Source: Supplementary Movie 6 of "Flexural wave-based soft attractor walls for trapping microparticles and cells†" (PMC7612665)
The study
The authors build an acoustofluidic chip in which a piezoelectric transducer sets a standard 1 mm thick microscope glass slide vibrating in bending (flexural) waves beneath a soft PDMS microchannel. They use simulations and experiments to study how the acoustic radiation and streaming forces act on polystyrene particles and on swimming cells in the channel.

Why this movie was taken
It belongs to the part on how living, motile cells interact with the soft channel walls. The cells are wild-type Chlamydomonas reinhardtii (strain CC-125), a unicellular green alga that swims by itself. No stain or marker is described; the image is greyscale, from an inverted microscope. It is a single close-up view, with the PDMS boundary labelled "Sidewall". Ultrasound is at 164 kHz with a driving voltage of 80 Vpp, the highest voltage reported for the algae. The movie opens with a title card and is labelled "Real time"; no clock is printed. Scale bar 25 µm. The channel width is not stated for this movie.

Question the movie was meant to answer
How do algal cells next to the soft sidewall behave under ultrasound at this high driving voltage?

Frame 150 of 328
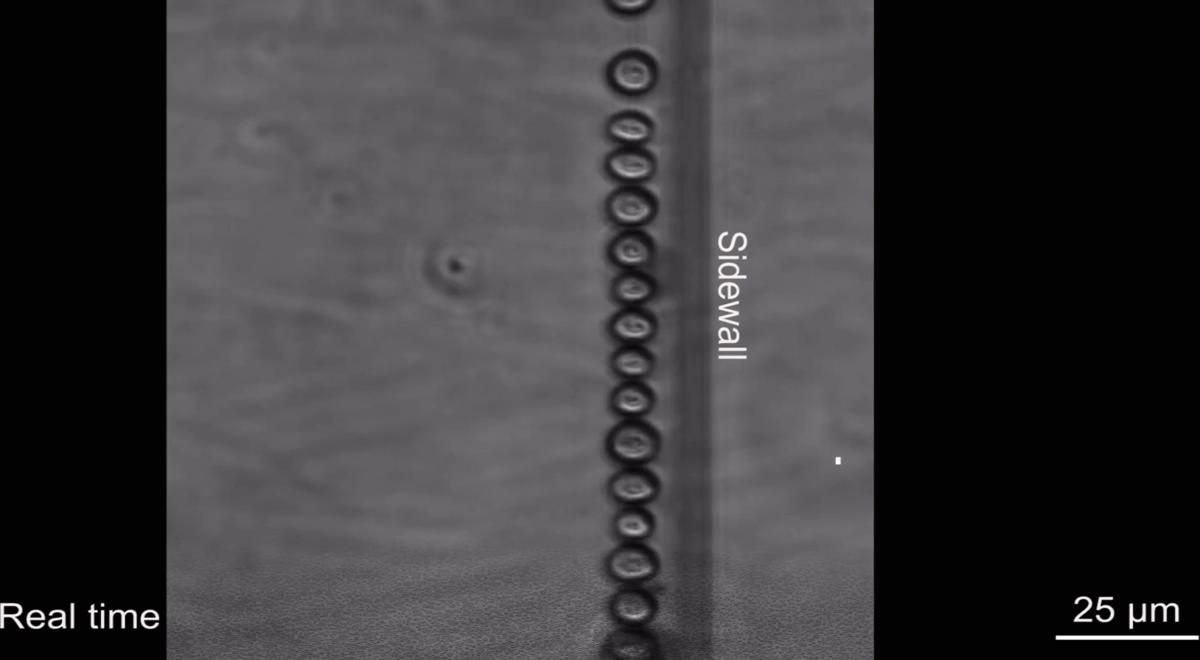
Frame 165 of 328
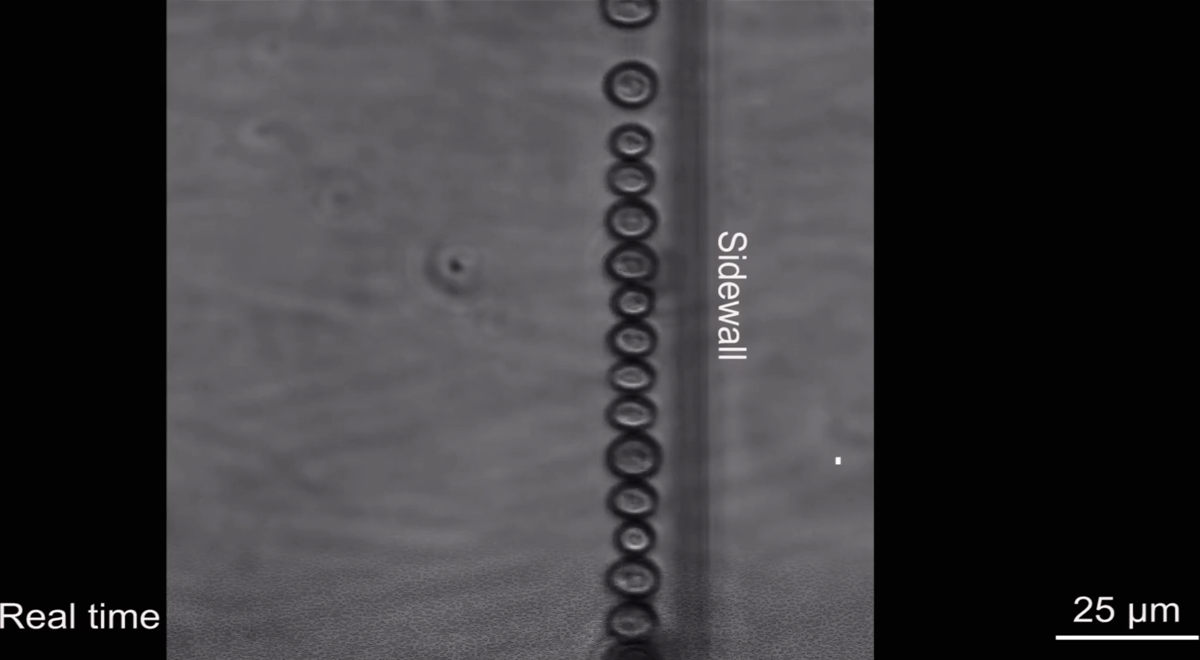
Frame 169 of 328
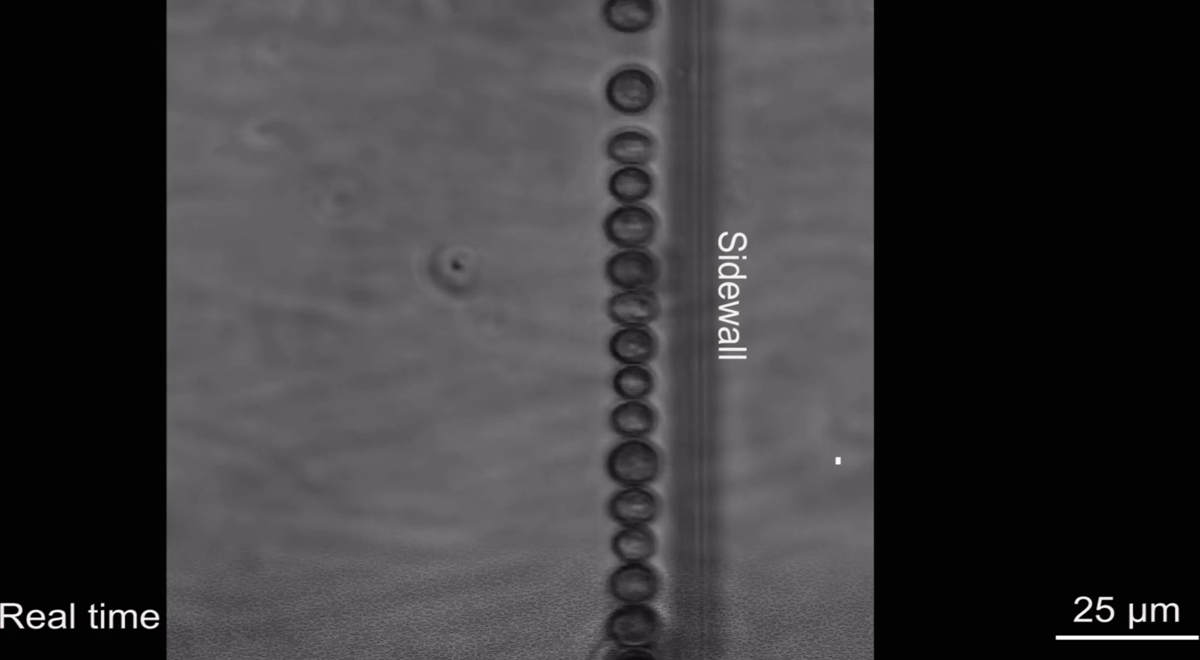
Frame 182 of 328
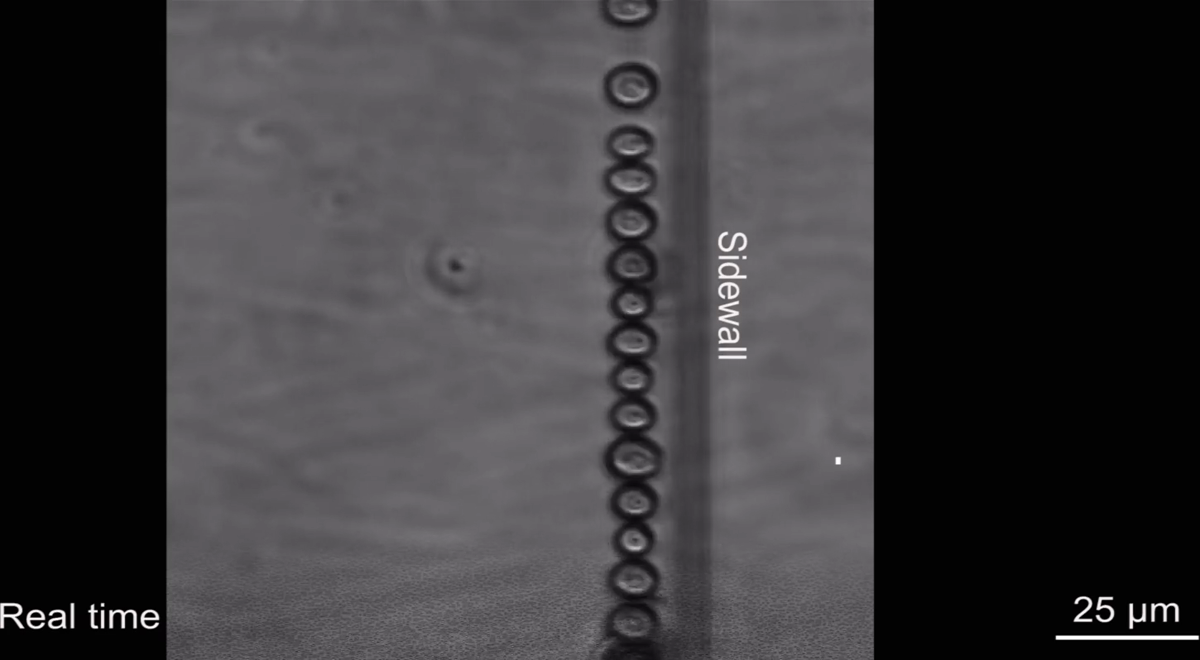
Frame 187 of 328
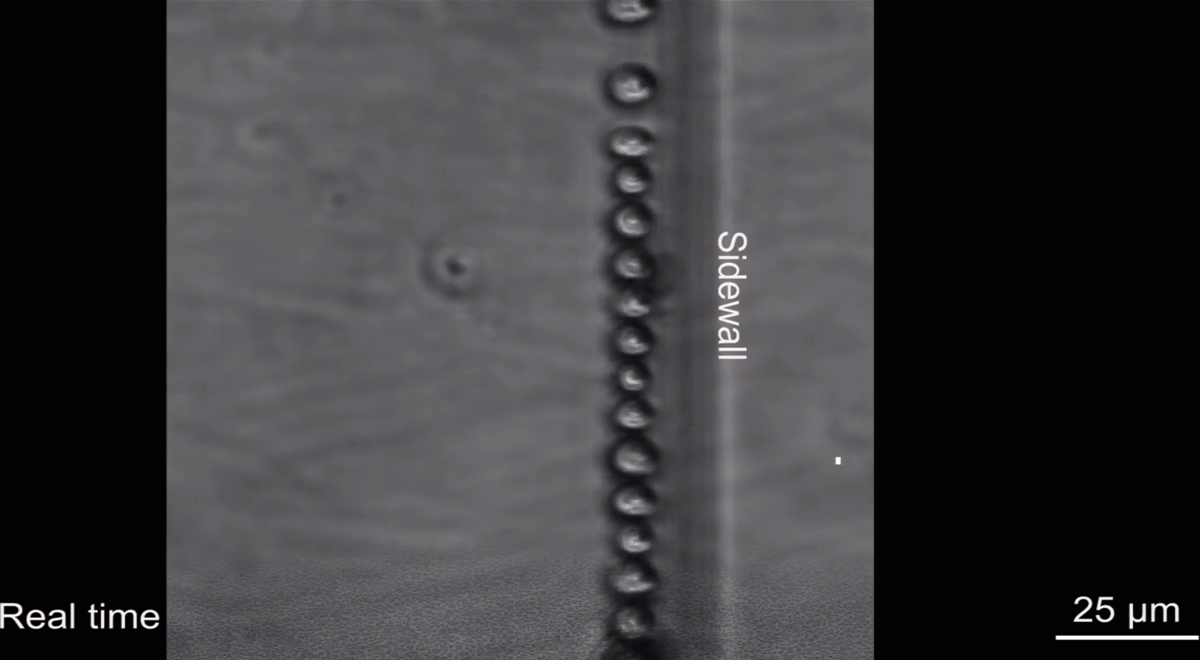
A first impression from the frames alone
The row may mark the core of a streaming vortex running along the wall, not a layer of cells sheared against it. Seen: small and large cells share one centre line, stay clear of the visible PDMS edge, tumble about an axis apparently parallel to the row, and slide easily along that axis while their wall distance stays fixed. Established: the viscous boundary layer in water at 164 kHz is about 1.4 µm by the standard formula, thinner than a cell radius, so the cell centres probably lie outside it. Inference: a vortex with its axis along the channel edge would explain the standoff, the size-independent centre line, the spin axis and the neutral sliding direction together. The notes treated trapping and near-wall shear as separate causes. No flow is visualised, and the true wall position is uncertain because the edge changes with focus.

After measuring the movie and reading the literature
Spinning algae row stands off the wall
Under strong ultrasound, about a dozen algae of different sizes tumble in one line beside a soft wall, with centres that do not follow the offset expected if they rested on a flat wall, but nothing in the movie shows the flow, so whether the line marks a vortex centre is untested.

The test that matters, seeing the flow around the row, cannot be run on these files. Whether the line of algae marks a vortex core is therefore untested.

What is seen is narrower than first written. In one row, 11 tracked cells (12 in a second window, largely the same cells) with radii of 3.5-4.7 µm lie within about 0.1 µm of a fitted line. Their centres do not follow the offset expected for cells resting on a flat vertical wall: slope +0.18 and +0.19 against -1. They are not strictly independent of size, because larger cells sit very slightly wallward (p=0.039 and 0.013). The visible wall edge moves with focus, so the standoff, about 10.7 µm centre to edge in sharp frames, is not a firm distance. Width across the wall varies more than length along the row in 10 of 11 and 10 of 12 tracks, as for tumbling about the row, although a well-separated cell shows almost no difference. Texture recurs at about 3-10 Hz in 10 of 11 cells if the file is 30 fps, with aliasing open. A common direction of spin is not established: two windows of six are nearly uniform, four are mixed. The row slides about 13 µm along its length.

Repetition is weak. One S5 cell hovers about 9 µm from the wall line, but the authors' Fig. 6d plots trapped positions closer to theirs. S1-S4 cannot resolve it.

For cause, I favour a joint equilibrium of radiation force and streaming drag on the wallward side of a roll running along the channel (about 50%, inference). The paper's simulations contain such rolls, and their trajectory centres move wallward for larger beads, but at another frequency and for polystyrene. A true fluid core at the row is less likely (about 12%): simulated centres lie far from the sidewall, there is a weak size trend, and spin rates differ about 3.5-fold between neighbours. A radiation trap with near-wall shear, close to the paper's account, gets about 22%, and contact with a sloped wall or corner about 12%. Spin axis and axial sliding cannot choose between core and shear.

The paper already reports and illustrates the rotation (Fig. 6e). I found no offset or standoff analysis in the passages read; Figs 1, 2, 4, 5 and S1-S10 were not viewed. Cells spinning at the centre of a radiation-and-vortex trap are known (PMC9352906). What is left as new is one modest measurement beside a plain soft wall.

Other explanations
1. Row is the true core of a fluid vortex at the wall (about 12%). For: near-common line; such traps exist elsewhere. Against: simulated fluid centres lie about a quarter of the channel width in, read by eye; a weak size trend (p=0.039, 0.013) where a pure core predicts none; neighbour spin rates differ about 3.5-fold (0.09-0.32 cycles/frame), though contact friction or aliasing could do this; no circulating tracers seen.
2. Radiation equilibrium sets position and near-wall streaming shear only supplies torque, close to the paper's wording (about 22%). For: paper text. Against: simulated force arrows show no stand-off node that I could see.
3. Cells touch a sloped wall, ledge, ceiling or corner and the clearance is optical (about 12%). For: edge moves up to about 55 px with focus; Fig. 6d distances are small. Against: slope is not -1, which excludes only a flat vertical wall.
4. Swimming causes the spin (about 2%): axis shared in 10 of 11. No ultrasound-off control at this zoom.
5. Shear inside the viscous layer alone (about 2%): layer about 1.3 µm at 164 kHz, scaled from the paper's 1.69 µm at 100 kHz, thinner than all measured radii.

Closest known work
Nearest opened: PMC9352906 (SteAST, passages): radiation force plus a confined vortex holds cells at the low-velocity vortex centre, where they rotate on that axis. Same mechanism as proposed; differs in GHz device, lateral flow and device-edge vortex.
PMC7612665 (source, passages): same movie, rotation credited to near-wall streaming; no offset analysis found.
PMC8429439 (passages): simulated particles spiral to a mono-vortex centre above a critical size; no cells or spin.
PMC6265899 (passages): streaming at vibrating sidewall tips traps and spins large cells, faster at higher voltage and slower for larger cells.
PMC4814581, PMC11202289: search abstract or opening only.
Left as new: only the measurement, in one row of 11-12 algae, that centres beside a plain soft wall do not follow a contact offset.

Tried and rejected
Needed but impossible here: tracers, side view, true wall position, ultrasound-off control at this zoom, voltage series. All untested.
Common spin sense: 2 of 6 windows nearly uniform, 4 mixed; withdrawn as support.
Strict size independence: withdrawn, slope p=0.039 and 0.013.
Spin slower in larger cells: Spearman -0.57, -0.62, -0.55 in three windows (p 0.07, 0.04, 0.08), absent in three; not claimed.
Spin speeding up through the movie: seen in several cells, but refocusing gives spurious low peaks and static controls peak too; not claimed.
Five-fold spread in spin rate: narrowed to 3.5-fold, the slowest cell being in the control range.
S5 in-and-out spikes: cells at the bottom edge of view, not a wall-held cell circling.
S5 stuck cell as contact reference: different focal plane, weak.

